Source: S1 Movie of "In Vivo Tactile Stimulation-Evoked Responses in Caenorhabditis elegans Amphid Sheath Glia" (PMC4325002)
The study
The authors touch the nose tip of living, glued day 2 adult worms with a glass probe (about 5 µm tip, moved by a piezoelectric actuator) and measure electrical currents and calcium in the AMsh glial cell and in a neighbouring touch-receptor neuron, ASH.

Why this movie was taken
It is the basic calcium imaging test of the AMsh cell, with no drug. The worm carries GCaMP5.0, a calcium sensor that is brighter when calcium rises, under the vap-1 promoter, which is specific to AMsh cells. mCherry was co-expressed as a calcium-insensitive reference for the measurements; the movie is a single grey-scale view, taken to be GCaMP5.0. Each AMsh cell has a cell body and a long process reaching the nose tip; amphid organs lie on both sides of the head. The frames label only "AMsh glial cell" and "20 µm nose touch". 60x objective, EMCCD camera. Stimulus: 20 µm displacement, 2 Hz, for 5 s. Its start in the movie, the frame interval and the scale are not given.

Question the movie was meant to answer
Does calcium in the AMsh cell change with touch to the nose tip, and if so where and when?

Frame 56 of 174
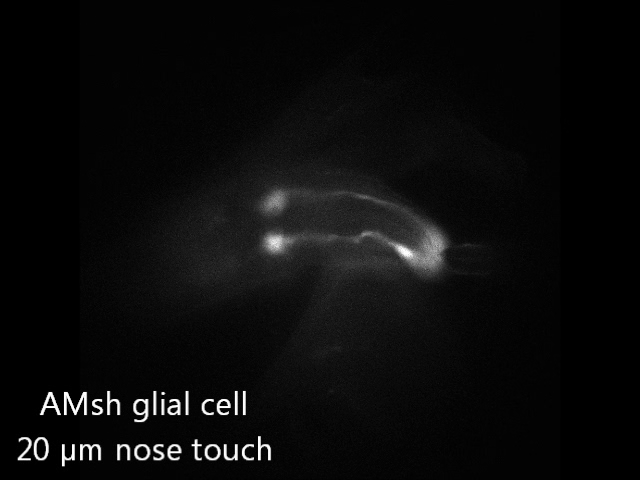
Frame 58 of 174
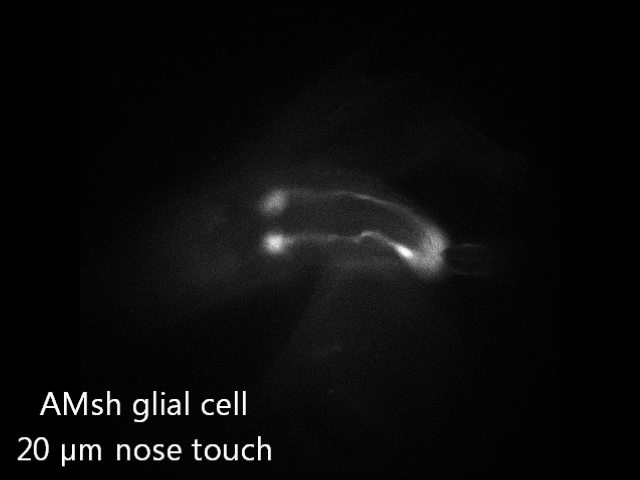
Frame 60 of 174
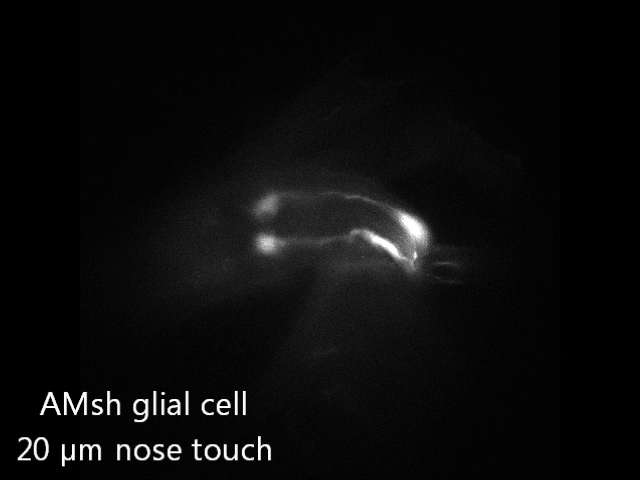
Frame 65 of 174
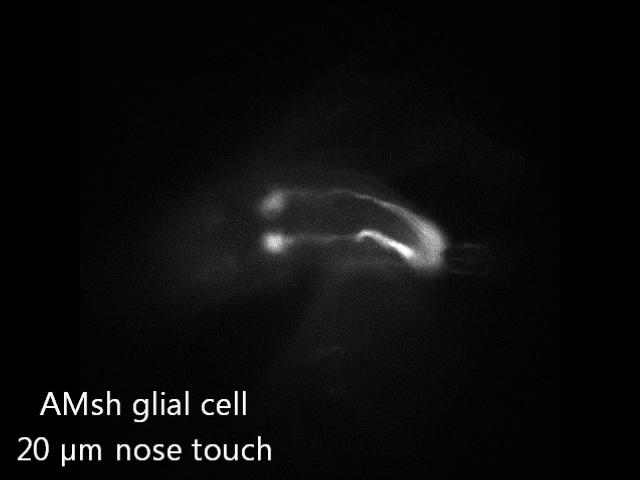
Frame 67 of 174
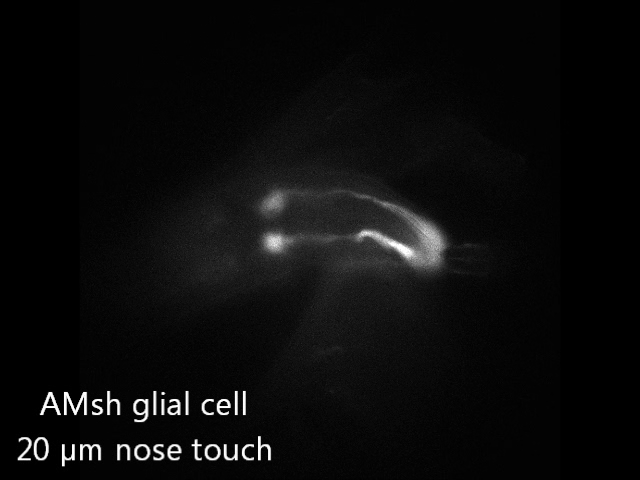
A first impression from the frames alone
The calcium front keeps its height as it travels, yet slows: an intermediate between diffusion and a self-renewing wave. Seen: each newly reached stretch rises to about twice rest or more and holds, with a fairly sharp leading edge, even at the soma end. The front nevertheless slows strongly toward the soma. Established: diffusion from a local source usually gives a fading, blurring front, whereas a fully regenerative wave in a uniform cable keeps both height and speed. Inference: a constant-height but slowing front could mean wave-like release in a process that widens, or diffusion read by a steep sensor that makes any modest rise look similar. If the pictures were near 1 per second and the process about 100 µm long (both are assumptions), the average speed would be several µm per second, fast for buffered calcium diffusion over that length.

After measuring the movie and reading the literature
A sharp, slowing calcium front in glia
After a touch to the nose of one worm, calcium moved down both glial processes towards the cell bodies as a fairly sharp front that slowed several-fold; a computer model of plain diffusion into saturable calcium binders can copy this without a self-renewing wave, but only if the calcium sensor was nearly full.

When this worm's nose is touched, calcium rises at the tip of each AMsh glial process and then travels to the cell body. The reader's description holds in part for both cells and fully for one. The 174 frames hold only about 42 distinct images, about 1 s apart by matching the soma trace to Fig 3B (inference). In 2 of 2 cells, in one worm and one touch, the front is fairly sharp and slows several-fold. Position grows as time to about the 0.3 power. The edge widens near the soma. Height is nearly even over the lower cell's proximal half but falls by about a third in the upper cell.

The reader placed this between diffusion and a self-renewing wave. First, what is not shown: nothing here tests mechanism directly. No mutant, store blocker or low-affinity sensor was used, and my preferred account needs a sensor close to full. With the sensor kept below that, the passive model failed badly.

With that assumption, plain diffusion is enough. Calcium let in at the nose for 5 s, moving into saturable binders and pumped out mainly at the nose, reproduced most front positions, edge widths and the held mid-process signal in 2 of 2 cells, with a late soma rise that was not fitted. The lower cell's first positions and distal decay fit less well. Each stretch must fill before calcium moves on, which gives a tall, sharp front that slows. Eleven free parameters mean this is sufficiency, not proof.

The weaker-touch movie cuts both ways. Its front is smaller and rises slowly near the soma, unlike an all-or-none wave. Yet it reaches the soma, no later than after the stronger touch, while the model with less influx fades steeply. It is one different worm.

The late phase also keeps a release wave alive: the distal process falls while the mid process holds and the soma climbs, and the authors' ratio plot shows the soma overtaking the process. EGL-19 supports touch calcium in these cells. I put passive buffer-filling at 55% and a slowing release wave at 32%.

The paper reports the propagation, a 13 s soma delay and the word 'wave'; I found no front speed, shape or mechanism. Buffer-filling fronts are known elsewhere. What is left as new is the measured shape of the front in this living glial cell, and the finding that 'wave' is not yet required.

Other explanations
1. Release wave (stores or EGL-19 entry) that renews the front but slows as excitability falls: about 32%.
- For: sharp edge; the lower cell's mid process and both somata stay high or rise while the distal part falls, as in the Fig 3D ratio trace; weaker touch in S2 still reached the soma, and not later; AMsh touch calcium is reduced by loss of EGL-19.
- Against: strong slowing in 2 of 2 cells; edge broadens; upper-cell height falls about a third; S2 response is graded; a passive model suffices.
- Not fairly tested: the one release model I ran was searched briefly (rms 0.208 against 0.205 passive).

2. A spreading messenger such as IP3 that triggers release locally: about 7%. Untested; would also slow.

3. Diffusion made sharp only by sensor steepness, without filling of the sensor: about 4%. Against: the capped-sensor fit gave edges of 44-53 px.

4. Artefact of repeated frames, drift or focus: under 2%. Rest F/F0 is steady within 1-2% over most of the process, the tip settles within 2-3 px, and both cells show the front.

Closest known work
Nearest: PMC4325002 (source, opened): same movie; propagation, 13 s delay and the word 'wave'. Left as new: the front's slowing, edge and height in 2 cells, and a passive model that fits them.

- PMC13679644 (opened by passages): nearest mechanism. Calcium-bound indicator spreads as a sigmoidal front while buffers saturate, position going as square root of time, faster with larger influx. Differs: other cells, speeds over 100 µm/s, very short times. The physics is therefore not new.
- PMC9247319 (opened by passages): same 20 µm, 2 Hz, 5 s touch; calcium in AMsh soma and processes, reduced in egl-19 mutants and by AMsh egl-19 RNAi. No front analysis in the passages.
- PMC12231307 (opened by passages): AMsh touch responses do not need PEZO-1; no propagation in the passages.
- PMC4300085 (opened by passages): model of abortive and propagating release waves; not this cell.
- PMC8813913: not available.

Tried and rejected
- Constant speed and pure square-root law: rejected by fit in both cells.
- Passive model fitted to front and width only: good (score 0.6) but loses all late signal.
- Passive model with uniform extrusion plus late phase: fails (16.5); with nose-weighted extrusion works (3.0 lower; 0.96 upper).
- Passive model with unsaturated sensor: fails (15.8).
- Model influx cut to 0.3-0.7: steep loss of signal beyond 90 px, more than S2 shows.
- First coarse passive and release searches converged early and do not discriminate.
- S5 process: no measurable front, haze.
- Searches for a slowing, constant-height glial front found no match.

